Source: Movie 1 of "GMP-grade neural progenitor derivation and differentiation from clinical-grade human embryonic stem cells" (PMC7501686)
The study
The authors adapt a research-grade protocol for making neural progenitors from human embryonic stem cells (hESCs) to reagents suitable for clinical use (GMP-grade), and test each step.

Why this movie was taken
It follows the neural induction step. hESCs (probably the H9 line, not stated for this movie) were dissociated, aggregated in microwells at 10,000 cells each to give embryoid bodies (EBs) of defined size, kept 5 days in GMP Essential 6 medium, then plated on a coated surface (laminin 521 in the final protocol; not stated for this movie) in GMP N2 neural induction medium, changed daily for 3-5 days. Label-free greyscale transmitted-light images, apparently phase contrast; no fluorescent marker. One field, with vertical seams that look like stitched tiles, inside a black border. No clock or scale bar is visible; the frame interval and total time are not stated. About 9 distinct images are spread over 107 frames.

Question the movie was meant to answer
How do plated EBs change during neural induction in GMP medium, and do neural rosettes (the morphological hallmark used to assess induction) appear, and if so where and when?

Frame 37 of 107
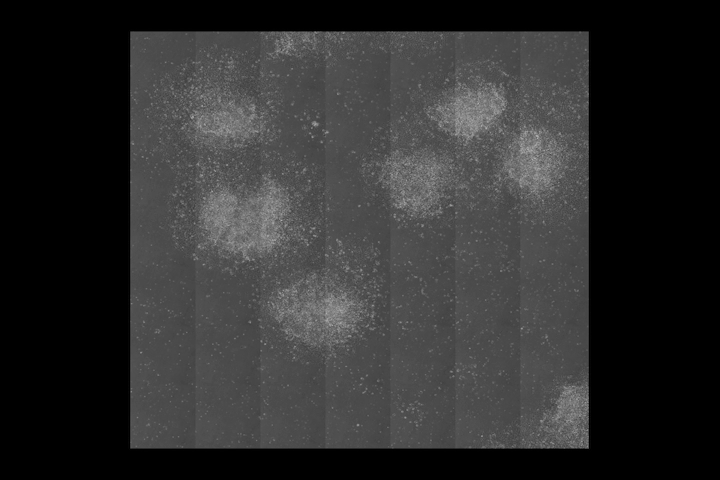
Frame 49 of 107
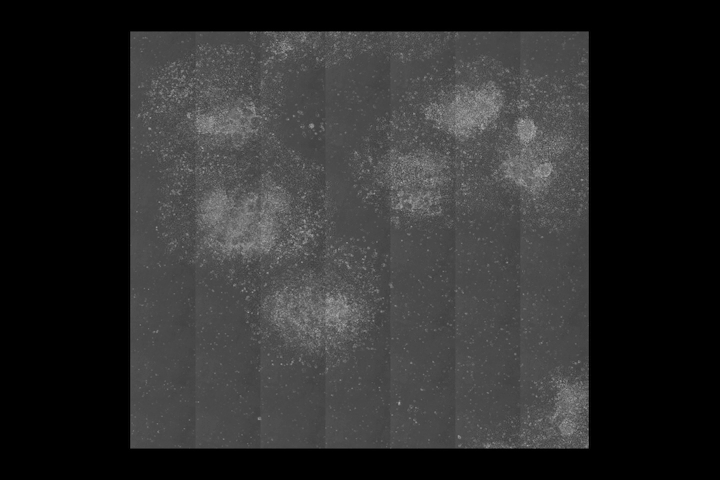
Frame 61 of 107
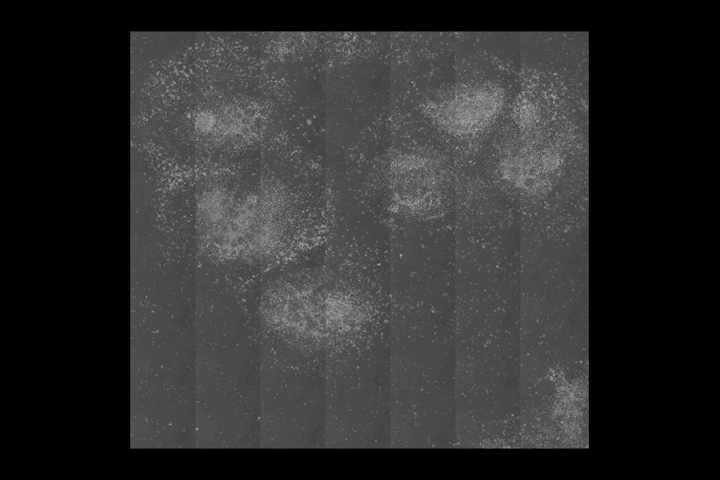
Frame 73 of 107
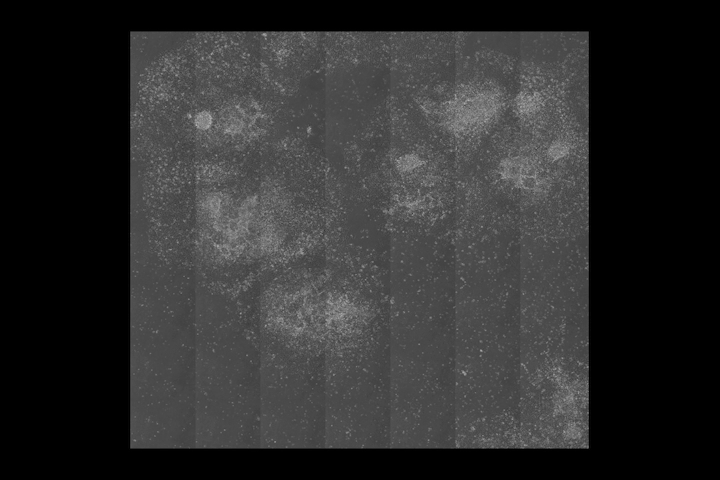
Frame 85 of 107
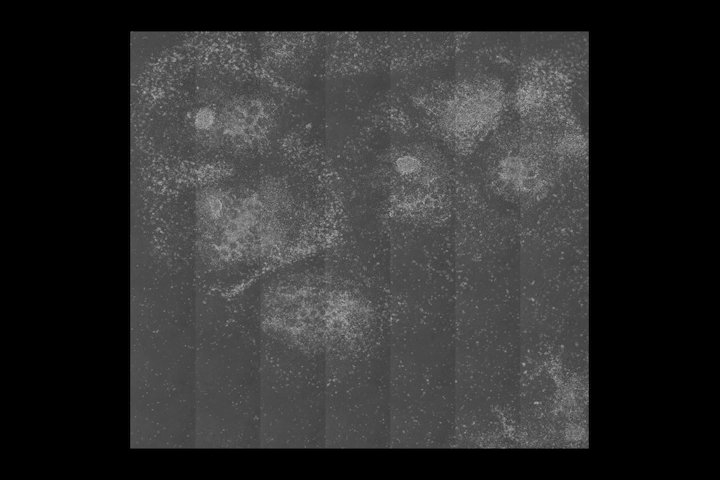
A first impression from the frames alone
Compact clusters either leave as moving groups and loosen, or stay in place while the tissue beside them thins. Seen: the right-hand body's two domains move progressively outward over successive frames and end as diffuse patches. The upper-left island hardly moves from 49 to 97, and its separation comes mainly from loss of dense tissue between it and the core. The central island also stays put from 73 to 97 and keeps a smooth rim. Inference: there may be two mechanisms, collective export of a cluster and isolation of an anchored cluster by thinning around it. The stable ones could be epithelial cysts or residual pluripotent colonies, which would matter for a clinical-grade product.

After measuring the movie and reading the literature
Some stem-cell clumps seem to drift, others tighten
As clumps of human stem cells spread and turn into early neural tissue, two round sub-clumps of one body appear at positions further and further out and lose their sharp edge, while three in three other bodies stay put and sharpen; whether the same cells travel, and what they are, cannot be told from this movie.

What this movie cannot show comes first. It holds nine distinct images, 12 h apart according to the supplement. Whether a moving clump keeps the same cells was tested two ways and not proven: patch matching recognises the still islands but scores the movers within or near the mismatched range, and blind linking of all bright peaks gives 9 of 110 tracks of 30 px or more, some clearly false.

What is seen is a contrast between dense round sub-domains of spreading embryoid bodies. Of six that could be followed, two, both in the right-hand body, shift 32-46 px outward between frames 49 and 97 while that body's rosette core moves about 4 px. Three, in three other bodies, move under 8 px. The sixth, at the lower-right field edge, shifts roughly 15 px and is intermediate. Debris drift is below 1 px in this period.

Their edges diverge. With one circular fit for all, the two movers' rims fall by about half, with a temporary recovery in one; the three still islands' rims rise 1.5- to 3-fold; the sixth falls and partly recovers. Debris sharpness shows no matching focus loss. The movers do not clearly enlarge, so 'loosen' means only a lost rim.

The first reader's 'thinning' is half right. Beside the upper-left island the gap dims, but the island also contracts to about half its area and brightens. Beside the central island the gap dims and then recovers. Compaction is thus at least as important as thinning.

The most economical account is that of a spreading aggregate in which some domains are drawn out with the sheet and others round up. It is inferred. Two separate mechanisms are not established: body, time of appearance and outcome are confounded. Pluripotent or cyst identity is untested; one of three still islands looks ring-like, the other two nearly filled.

The paper uses the movie only for rosettes at the centres of bodies within 3 days; its Discussion adds nothing on this. One Fig. 2A panel has a similar unremarked ball; Fig. S1's image could not be opened. The nearest opened paper reports compact, partly non-neural aggregates during neural induction in monolayer; wetting and dewetting of aggregates is also known. What is left is the fate of individual sub-domains, in one movie, without replication.

Dense time-lapse with sparse labelling, then OCT4, NANOG, PAX6, SOX10 and ZO-1 on the same field, would decide.

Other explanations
(1) New clusters at successive positions, no transport. For: failed patch identity for movers, chance links of similar length, sharp rim lost between f49 and f61. Against: each domain is a conspicuous, followable object by eye in 5 images, with one candidate per image and a consistent direction. 0.3.
(2) One process at different stages, or local sheet flow in one body. For: movers share a body and go up or up-right; the sixth domain is intermediate; strong rims appear at f49 in the movers and f73-97 in the stayers. Against: opposite rim trends; static core. 0.4; overlaps the main account.
(3) Residual pluripotent colonies (stayers). For: round, smooth, persistent; Oct4+ cells reported after the same selection reagent (PMC4148335). Against: no marker; neural, epithelial or dying balls could look alike. 0.15.
(4) Epithelial or fluid-filled cysts (stayers). For: ring-like look in 1 of 3 stayers (left body, f85-97; centre 94 vs rim 102). Against: 2 of 3 have nearly filled discs (about 104 vs 109; 99 vs 105 at f97). 0.2.
(5) Imaging artefact. Drift, shading and focus controls are passed; several islands lie just right of tile seams but keep closed rims after flattening. 0.05.

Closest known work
Nearest, opened: PMC10806250, human iPSC neural induction in monolayer. Untreated cultures aggregate into clusters that grow heterogeneously; compact aggregates hold small rosettes and some nestin/PAX6-negative cells; disrupting E-cadherin adhesion raises migration and suppresses aggregation. Same: compact aggregates beside flatter tissue. Left as new: following individual sub-domains of plated embryoid bodies, with 2 shifting outward and 3 rounding up in place.
PMC11285874 (opened): wetting, dewetting and coexistence of aggregate and monolayer; same proposed physics, not neural induction.
PMC7593581 (opened): basal spreading of neural rosette colonies; no export or isolation of clusters in the passages read.
PMC11558136 (opened): one epithelial population confined by another becomes 3D aggregates; an analogue of the stayers.
PMC4148335 (opened): same selection reagent, more Oct4+ cells than after manual selection; relevant only to purity.
PMC5018318 (abstract only): outgrowth from plated embryoid bodies.

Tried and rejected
Drift as cause: rejected. Global focus loss as cause: not supported. Patch matching as proof of identity: works for stayers, fails for movers. Blind linking of all peaks as proof of unusual displacement: not decisive, 9 of 110 tracks reach 30 px or more, and the linker mislinks around the still upper-left island. Growth in area as loosening: not found. Lasting thinning beside the central island: not found. Lumen in the upper-left and central islands: not clear. First rim scan spoiled by the border, repeated. Other movies: wrong stage. Fig. S1 image: unavailable. No scale, so pixels only.

